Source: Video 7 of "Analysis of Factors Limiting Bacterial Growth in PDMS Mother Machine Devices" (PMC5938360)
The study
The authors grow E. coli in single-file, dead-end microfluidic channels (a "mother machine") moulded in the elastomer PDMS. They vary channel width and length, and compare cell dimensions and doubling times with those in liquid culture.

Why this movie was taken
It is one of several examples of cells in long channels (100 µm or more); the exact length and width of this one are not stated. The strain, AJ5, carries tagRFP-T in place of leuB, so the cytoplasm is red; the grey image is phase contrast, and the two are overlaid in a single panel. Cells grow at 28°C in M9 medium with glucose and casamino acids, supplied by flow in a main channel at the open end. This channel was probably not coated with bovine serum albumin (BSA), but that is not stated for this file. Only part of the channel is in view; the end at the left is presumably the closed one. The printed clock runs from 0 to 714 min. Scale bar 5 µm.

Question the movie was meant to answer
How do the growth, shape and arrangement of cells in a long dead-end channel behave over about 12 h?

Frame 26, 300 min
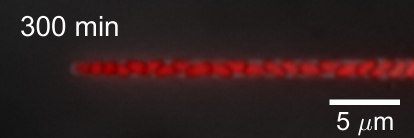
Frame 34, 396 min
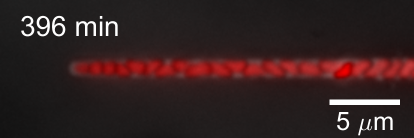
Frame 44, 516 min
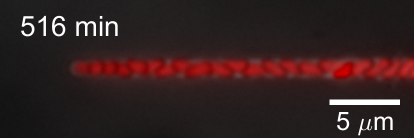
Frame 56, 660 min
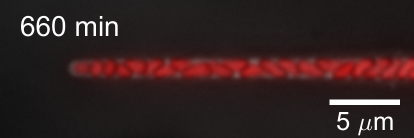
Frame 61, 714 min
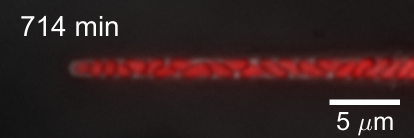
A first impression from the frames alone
One jammed cell abruptly condenses, neighbours close in, and it slowly recovers over about five hours. Seen: within one 12-min step (300-312 min) a single tilted cell becomes compact, much darker in phase and stronger in tagRFP-T, while adjoining cells change little. Its neighbours shift toward it by a few tenths of a µm. It stays bright through about 528 min, fades from about 552 min, and nearly matches its neighbours by 660 min without visible emptying. Inference: the onset is too fast for synthesis. Reversible water loss, or a change in envelope permeability while protein is retained, would link smaller size, denser phase and brighter reporter. The inward shift of neighbours suggests stored axial load in the file. The main rival is a cell rotating toward the optical axis, which would also shorten and brighten it and free axial space. The late recovery overlaps the file-wide optical change near 624 min, so its final part may be overstated.

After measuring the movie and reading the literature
A squeezed bacterium suddenly condenses, then partly returns
In one crowded dead-end channel, a squeezed bacterium became darker, brighter-labelled and slightly smaller between two frames while its neighbours closed in by about a quarter of a micrometre; its look partly returned over five hours, but the lost space did not.

What would decide the cause, z-stacks and raw channels, is not available, and my model of shrinkage against tilt did not decide it. What follows rests on one large event in one cell.

In a jammed file of E. coli, an oblique cell about 19-20 µm from the closed end changed state between 300 and 312 min. It became much darker in phase and about 1.5 times brighter at its peak, without red saturation. The step was 23.5 grey levels where ordinary scatter is 1.1. Its projected area fell from 1.27 to 1.14 µm². Flanking cells moved in by 1.1 and 2.1 pixels, closing 227 nm at once and 301 nm by the next frame; control steps were at most 0.45 pixels. The integrated reporter of the tracked slice rose 4%, so the brightening is concentration or thickness rather than synthesis.

Recovery was partial. Relative brightness fell from 1.49 at 384 min to 1.19 at 660 min (1.03 before), close to a neighbour that had itself brightened. Phase was still darker than before and than the neighbour, and the lost space never reopened. The fade began before 528 min, earlier than first described.

The first reader missed briefer episodes: the same cell at 192 min, the same cell with opposite sign at 252 min, and the adjacent cell at 696-708 min. That makes four episodes in two cells. Clear gap closure accompanies two; the 252-min one has none and coincides with drift; the last closes only 0.65 pixels. None of three testable other movies showed a comparable step, though small episodes could be missed there.

Loss of water with protein retained is my best reading, about 45%. E. coli is known to shrink and recover in this way under imposed osmotic shock, and the 7% in-plane shortening fits only about 30° of tilt, too little to explain the brightening. Against it, the measured shrinkage is also too small to explain the brightening, and the space never came back. Rotation out of the plane is nearly as likely, about 40%: a 50° tilt matches brightness and closure, but needs about 1.55 µm of height in a channel moulded at 1.15 µm; a bulging roof might give some of it. Turgor, ion channels and stored load are untested.

The paper reports file-wide pressure, broadening and release. Its text, Figure 5 and Supplementary Figure 5 do not show this event. The nearest papers opened concern imposed osmotic shocks and slow density rise in pressed yeast. The onset is confirmed, the recovery partly, the cause not.

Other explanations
1) Out-of-plane rotation or re-packing of the jammed cell, about 40%. FOR: conserves signal, frees axial space, can flicker in both signs, can leave the gap closed; a tilt of about 50° gives -285 nm and 1.42x, as close to the data as shrinkage; the cell did turn in-plane by about 8° at onset. AGAINST: 50° needs about 1.55 µm of height in a channel moulded at 1.15 ± 0.05 µm, and the measured shortening fits only about 30°; a bulging roof could supply part of the height. The neighbour's unchanged length (1.30->1.34 µm) was measured on an over-split fragment of that cell, so it is not good evidence against rotation.
2) Envelope damage or death with partial protein leak, about 7%. FOR: tracked slice fell 1.094->1.050 relative to the far file between frames 44 and 52 while flanks rose; phase recovery is incomplete. AGAINST: no emptying. Viability unknown.
3) Focus or z-shift of one cell, about 5%: could change phase and peak, but not move neighbours 227 nm.
4) Display, splice, bleaching or saturation artefact, about 3%: confined to one cell; red unsaturated; flanks and far file steady; phase clipping limits only its depth.
5) New synthesis, under 1%: one step, integral nearly flat.

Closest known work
NEAREST, PMC3325977 (passages opened): E. coli shrinks in seconds after imposed hyperosmotic shock and recovers in 15-20 min plus hours. Same: fast shrinkage, slow recovery, cytoplasmic reporter. Differs: sucrose applied to all cells, no mechanical load. Left as new: an event without imposed shock, in one cell of a jammed file, with neighbours keeping the space.
PMC11809470 (passages opened): dry mass density rises under growth-induced pressure in yeast; cites bacterial work that I did not open. Differs: yeast, and attributed to continued biosynthesis at limited volume rather than a one-cell step.
PMC3869158 (passages opened): E. coli under hypo-osmotic shock can leak GFP yet stay phase dark, sometimes resealing. Differs: reporter lost, not concentrated.
PMC6338858 (abstract only): LL-37 rigidifies the cytoplasm and growth never recovers. Differs: added peptide, irreversible.
PMC5938360 (source, opened): same channels, event not mentioned.

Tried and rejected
Saturation, drift and display change do not explain the onset. Dark clipped patches in Videos 4 and 6 were viewed and look like darkening of the whole file. A threshold mask merged two cells at frames 59-61. The watershed over-split cells in several frames, including the adjacent cell at frames 58-61, so I withdraw its 'no shortening' as evidence; area comparison is kept only for the main cell at frames 26-28 and 31. Frame 22 coincides with a drift of the file and has no gap change, so it is the weakest episode. The adjacent cell's slice change (1.54 px-equivalents) lies within the full control scatter (-1.33 to 1.80). The forward model did not separate shrinkage from tilt. All ten searches were used; closed-access work was not covered.

